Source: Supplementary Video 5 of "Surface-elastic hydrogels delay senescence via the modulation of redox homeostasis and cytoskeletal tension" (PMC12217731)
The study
The authors grow primary human bone marrow mesenchymal stem cells (MSCs) on rigid tissue culture dishes (TC) or on gelatin hydrogels of different surface stiffness: soft (S, 3-5 kPa), moderate (M, about 7-10 kPa), hard (H, 20-40 kPa), or passaged stepwise from soft to moderate to hard (SMH). They ask how the substrate affects cell ageing in culture.

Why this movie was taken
It belongs to the motility assay. In the gel experiment, late-passage MSCs were serially passaged on one of these substrates, then reseeded on TC for two days before filming. The caption and frames do not name the condition; by file order SMH is possible, but this is unsure, as is the passage number. Single phase-contrast panel, no fluorescent marker. Coloured numbers and lines are manual tracks of nucleus centres (MTrackJ in Fiji); colours only distinguish tracks. The methods state 15-min intervals for 18 h. No clock or scale bar is visible in the supplied frames.

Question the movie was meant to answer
How far and how fast do individual MSCs move after this culture history?

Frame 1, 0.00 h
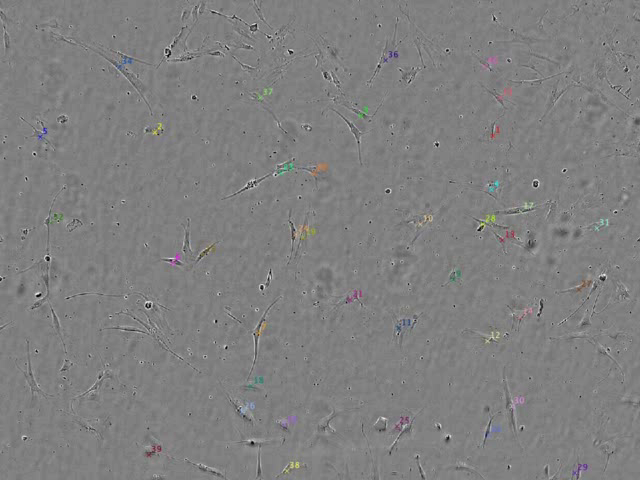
These are human bone marrow MSCs, adherent stromal cells that crawl one by one when they have room. In mesenchymal cells generally, Rac- and Arp2/3-driven actin pushes out a lamellipodium, integrins anchor it through focal adhesions, and myosin II pulls the nucleus forward and detaches the tail. All of these cells now sit on the same rigid plastic, so the assay asks whether earlier substrate stiffness left a lasting effect on this machinery, perhaps through YAP/TAZ activity, chromatin state or senescence. MSCs that age in culture typically become large, flat and slow.

After two days of reattachment the population is sparse, with wide open plastic between most cells, so contact should limit movement little except in the denser patches along the upper edge. Most cells are spread and well attached. Many are slender, bipolar spindles with long processes, a shape that suggests an established front–rear axis, while others, such as cells 11 and 21, are shorter with several extensions and probably have not settled on one direction. Long axes point in many directions, so the cells share no obvious alignment. A few compact, bright bodies could be rounded, dividing or dying cells. Each track is still a single point at a nucleus, so speed cannot yet be judged, and shape alone does not establish age.

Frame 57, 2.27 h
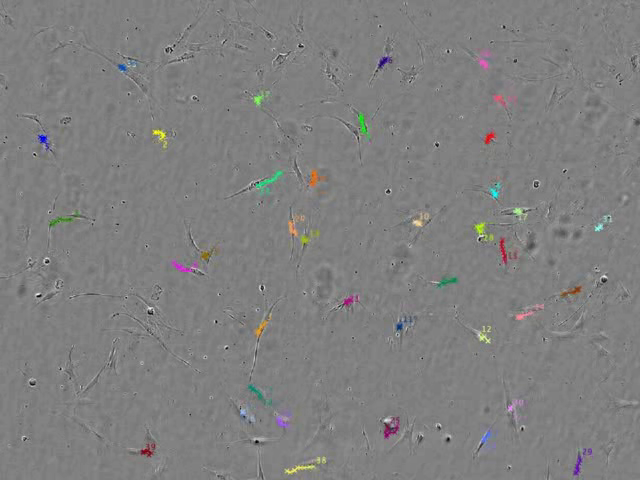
The MSCs have begun to separate by how they move: some crawl persistently while others shift about on the spot. Cells 23, 9, 13 and 38 leave short, fairly straight trails pointing in different directions, as expected of individual migration rather than a shared cue or drift. Cell 9 shows polarity being set up: it starts short, then becomes drawn out with a slender process ahead of its nucleus, which follows. Protrusion and adhesion at that end probably now outcompete the others, with myosin II bringing the nucleus forward. Cell 23 advances along its long axis, opening space behind it from the neighbours it touched.

Multipolar cells 11 and 21 keep their nuclei in tight clusters of positions, which fits competing protrusions pulling in several directions. However, long spindles such as 7 and 34 also advance little, so I would weaken my earlier inference: an elongated shape does not guarantee a working front–rear axis. Such cells may be balanced between two anchored ends, and slowness this early does not show senescence.

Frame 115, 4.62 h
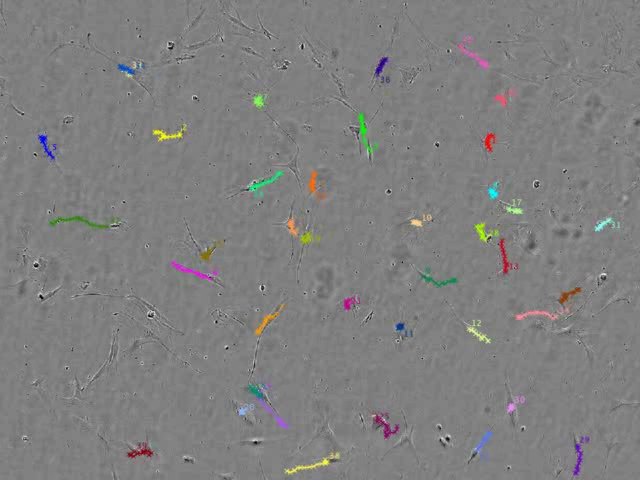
Motility now looks intermittent, with mode switches in both directions. Cell 9 keeps crawling along a gently curving path, so its polarity has lasted, while cell 23, persistent earlier, has nearly stopped. Cell 16, below the long spindle 7, did the reverse: it hovered beside a process linking it with cell 18, then near 2.8 h its body jumped along that line as a bright ball and respread as one spindle beside 18 by 3.6 h. Rear adhesions giving way under myosin II tension would do this; fibroblasts are known for abrupt retractions of a narrow trailing edge (PMC10881163). Mitotic rounding is less likely, as I see no sister. Cells 10, 11 and 37 still shuffle in place.

Other rounding is mitotic. An untracked spindle in the upper centre was elongated at 3.4 h, a bright ball by about 3.6 h, two touching lobes by 3.8 h, and was flattening by 4.1 h; a flat cell in the dense upper patch split the same way at 3.1 h. In adherent cells generally, mitotic rounding involves dismantling focal adhesions and stiffening the cortex. These cells, at least, are not senescent. A small bright body that passes cell 21 came from beyond it, so it is not its daughter.

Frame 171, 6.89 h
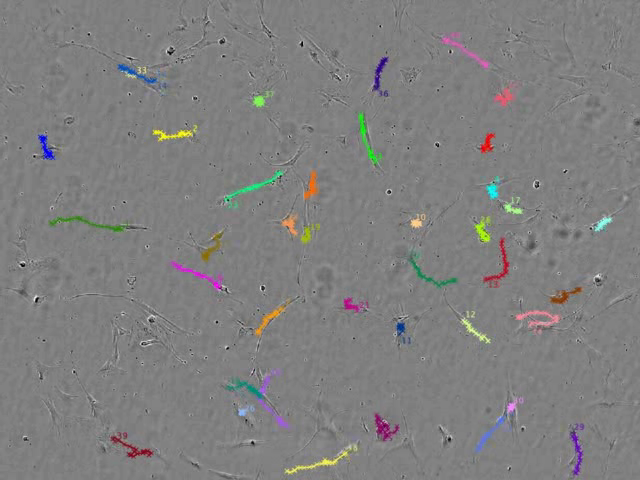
The MSCs are now changing direction as well as speed. Cell 13 made a nearly right-angle turn toward cell 9's side between about 5.4 and 6.1 h, and the cell just beyond 12 reversed, its nucleus returning almost parallel to its outward path. I see no clear collision at cell 13's turn, so a new protrusion probably took over the front, as Rac activity and adhesion shifted within the cell; an unseen contact or local matrix remains possible. Such turns lengthen the path without adding much net displacement.

Pauses are reversible: cell 23 has resumed crawling along its original axis, so its earlier stop was not a loss of motility. Cell 39, which had hovered, moved off abruptly between 5.8 and 6.1 h, while cell 9 has slowed after its long curve. Cell 22 reached 30 by a jump: with a thin process already stretched toward 30, its body rounded near 5.0 h, shifted about a third of cell 7's length in roughly 15 min, and respread as one cell against 30 by about 6 h. This again fits rear release; whether contact will repel it is not yet clear. Cells 10, 11 and 37 still hold their places.

Division continues alongside crawling: three untracked cells, two in the upper patches and one in the lower group, rounded and split into two lobes at about 5.8, 6.0 and 6.7 h.

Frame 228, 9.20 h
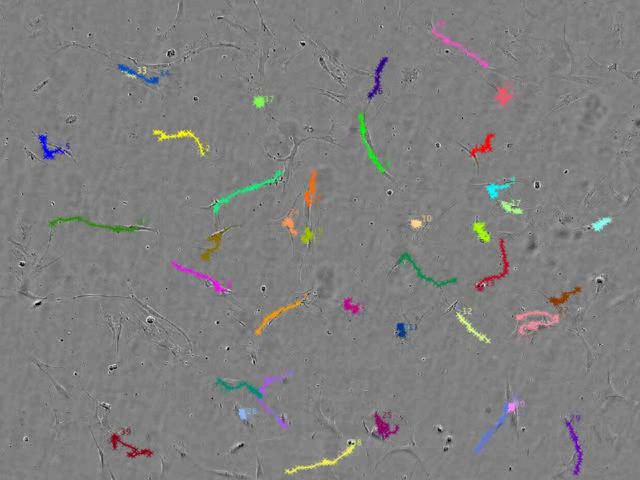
Several persistent cells are now losing their heading, so polarity in these MSCs seems to last for hours but not the whole recording. Cell 9 slowed, then hooked sharply back at about 8.0-8.4 h. Cell 2 turned almost at a right angle from about 8.0 h, and cell 23 bent off its old axis. None shows a clear collision, so a competing protrusion probably captured the front in each. The cell beyond 12 has now doubled back almost to its starting side, leaving a long path but little net displacement.

Cells 4 and 5 and the cell above 4 did the opposite, leaving tight clusters in one direction, so hovering is also reversible. Cells 10, 11, 21 and 37 still do not leave.

Cell 22 has not been repelled by 30: it has slid along 30's flank until the two nuclei lie side by side. Cell 13 became compact and bright from about 8.8 h; this could be mitotic rounding or contraction before another turn, and only division or respreading would distinguish them. Two untracked cells show what division looks like here, going from a ball to two touching lobes within about 15-30 min, at the upper edge by 8.2 h and in the lower group by 9.2 h.

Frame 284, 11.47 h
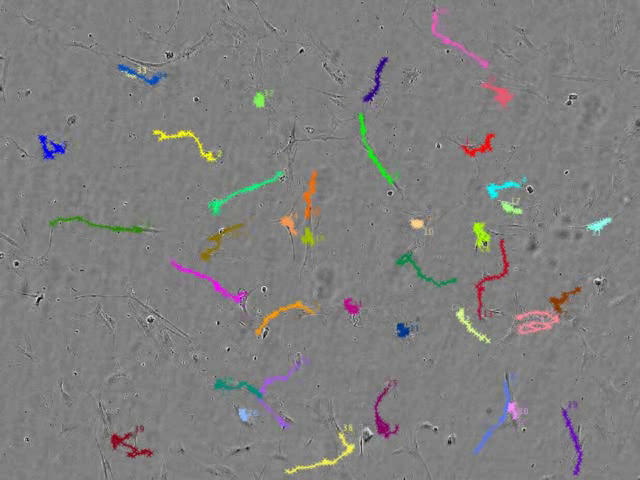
The MSCs keep resetting their direction while others divide. Cell 13 answers an earlier question: it stayed compact until about 9.6 h, then crawled off at roughly a right angle toward and past the front of cell 12. No sister cell appeared, so contraction and repolarization explain its brightness better than mitosis. Cell 40 likewise became a ball at about 10.4-11.1 h and flattened again with no visible sister. By contrast, four untracked cells split into two touching lobes between about 9.6 and 10.4 h, two of them close neighbours at the upper edge at nearly the same time, so this population is clearly still proliferating.

Cell 22 has now passed 30. Contact did not turn it back, but it bent the path: the cell left its original diagonal and followed 30's long flank, so 30's body probably guided it.

Cell 25 left a tight cluster from about 9.2 h, where it had stayed against an angular refractile fragment, then slowed by 10.3 h, while cell 38 turned sharply from about 10.3 h. Cell 9 now shuffles where it hooked back, perhaps with no dominant front, and cell 5 doubles back toward its start, so escape from hovering need not last. Cells 10, 11 and 37 remain local, but slow movement alone still cannot identify senescence.

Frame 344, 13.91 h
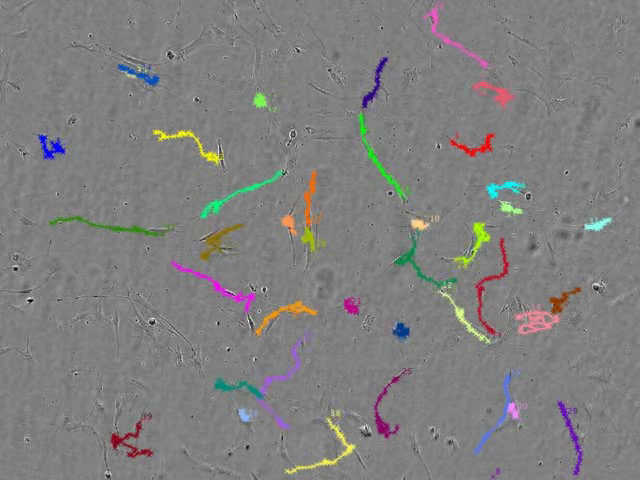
Several paused MSCs restart, but some keep their old axis while others build a new one. Cell 12 barely moved until about 12.7 h, then dashed onward in its original direction by 13.5 h, so its polarity survived the pause. Tail release under myosin II tension could explain the burst, though no detachment is resolved. Cell 28 instead left its tight cluster from about 11.9 h by drawing out a process past the refractile fragment beside it, then bent sideways by 13.9 h, suggesting that a second protrusion captured the front. Cell 9, which I described as shuffling, extends processes toward cell 10 and crawls that way from about 13.5 h, showing its loss of heading was temporary.

Division also goes on: a flat untracked cell rounded at about 11.1 h, split into two lobes by 11.6 h and respread. In the upper centre, a spindle became compact and bright by 13.9 h while thin processes remained. Mitotic rounding or simple contraction are both possible; only two daughters would decide. Cells 10, 11 and 21 still stay local.

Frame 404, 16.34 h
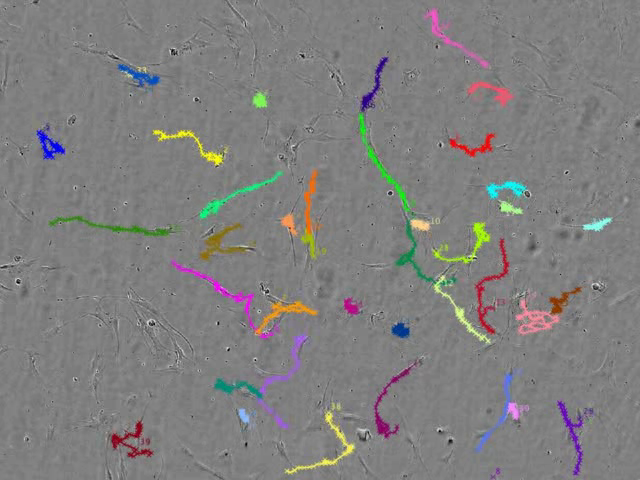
The MSCs now mostly turn back or stall, so paths lengthen more than net displacement. Cell 13 reversed along its recent path, then bent sideways by 16.3 h. Cell 29 also backed along its trail before branching off from about 15.1 h. Such reversals fit a former rear becoming the front, with Rac-driven protrusion and stronger adhesion switching ends, though I cannot see that switch.

Cell 12's dash was brief: it slowed and hooked back. Cell 28 ran on until about 15.1 h, then paused. Cell 9 continued to cell 10's flank while another crawler, cell 3, arrived from the opposite side; cell 10 itself hardly moved. Whether these cells will slide past or repel one another is not yet clear.

The compact cell in the upper centre did divide: it stayed round until about 14.3 h, formed two touching dark lobes at 14.5 h, and by about 16 h two branched bodies had respread there. A cell at the lower edge split at nearly the same time, by 14.3 h. Mitosis suspends crawling only briefly here, since both cells regained processes within about an hour. Cells 10 and 21 still stay local.

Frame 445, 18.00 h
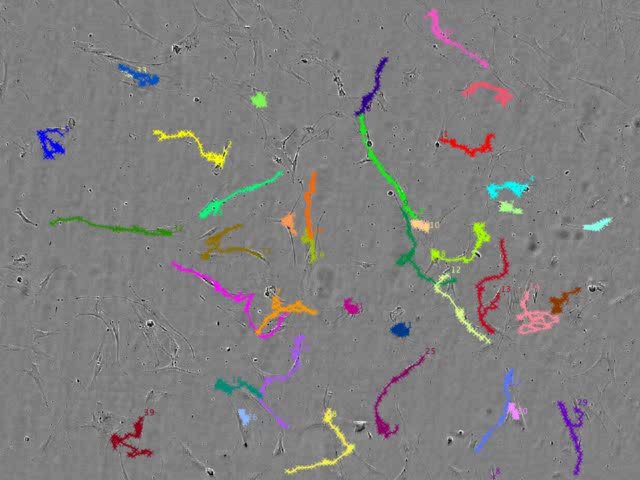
By the end, the MSCs still crawl as independent units, and the main events are again new fronts rather than new long runs. Cell 2 turned back on its last heading after about 17.4 h. Cell 6, which had run far across open plastic, hooked around and moved up toward cell 7, itself turning, so repolarization has not faded. Cell 25 kept its heading, though slowly, while cell 13 continued along its sideways branch.

The encounter beside cell 10 ends in passage: cells 9 and 3 came head to head, their nuclei drew level at about 17.2 h, and by 18.0 h each had slid just beyond the other, with 9 still pointing its long process along 3's old path and 3 bending toward 10. Neither recoiled, so contact repulsion was weak here. Above them, a spindle on cell 3's old path became compact and bright by 18.0 h; mitotic rounding or contraction would both fit.

Over 18 h, motility varied widely: a few cells made long directed runs, many lost displacement to turns, and cells such as 10 and 21 stayed local. This probably reflects differences in how long one front dominates. Without the condition, scale or a comparison dish, it cannot show an effect of earlier stiffness or ageing.

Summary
MSCs crawl by extending an adhesive, actin-driven front and pulling the nucleus and tail after it. Here they did so as independent units whose polarity was temporary. By 2.3 h persistent crawlers had separated from cells that hovered, and their varied headings argue against a shared cue. Behaviour then switched repeatedly. Cell 23 paused by 4.6 h and resumed by 6.9 h, and cell 13 turned sharply at 5.4-6.1 h. Cell 9 hooked back at 8.0-8.4 h and crawled off again from 13.5 h. Cell 12 dashed along its old axis at 12.7-13.5 h, then hooked back by 16.3 h. Some advances were jumps: cells 16 (2.8 h) and 22 (5.0 h) rounded, shifted within about 15 min and respread as one cell, as if the rear let go. Cells 10, 11, 21 and 37 stayed local throughout. Competition between protrusions probably sets how long one front dominates, though no molecules were imaged. About fifteen cells rounded and split into two lobes between 1.6 and 14.5 h, so the dish is clearly still proliferating.

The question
Partly answered. Individual movement is clear, but only in relative terms. Over 18 h the farthest-travelling nuclei (3, 6, 9, 12, 32) ended about 1.0-1.4 times the length of spindle 7 from their starts, roughly 0.05-0.08 lengths per hour. Many others lost displacement to turns, and cells 10, 11, 21 and 37 gained almost none. The 4.62 and 9.20 h frames show the divergence; 13.91 and 18.00 h show the turns, restarts and final tracks. Without a scale bar I cannot give micrometres per hour, and hand-marking jitter inflates path length in stationary cells. No numbered cell clearly divided, so the tracked set may under-represent cycling cells. Without the condition, passage or an identified comparison dish, nothing here shows an effect of stiffness or ageing.

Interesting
1. The cell beyond 12 shuttled over nearly the same ground, making parallel passes by 13.9 h before leaving sideways by 18.0 h. It may alternate between two ends, or follow matrix it deposited. The shuttling is clear, its cause a guess. Rac and fibronectin imaging, or displacing cells onto fresh coating, would help separate these.

2. Cell 36 ended where the long-running cell 3 had begun. Trail following is possible, but chance or a shared starting alignment is as likely; confidence is low. Comparing path overlap with randomized tracks, then staining matrix trails, would test it.

3. Contact rarely seemed to repel cells: 22 slid along 30's flank and passed it by 11.5 h, and 9 and 3 met head to head and slid past each other at about 17-18 h. Contact inhibition of locomotion may be weak, with neighbours guiding rather than blocking. Confidence is moderate, from few encounters. Scoring headings before and after many collisions, with N-cadherin blocked in some dishes, would test it.

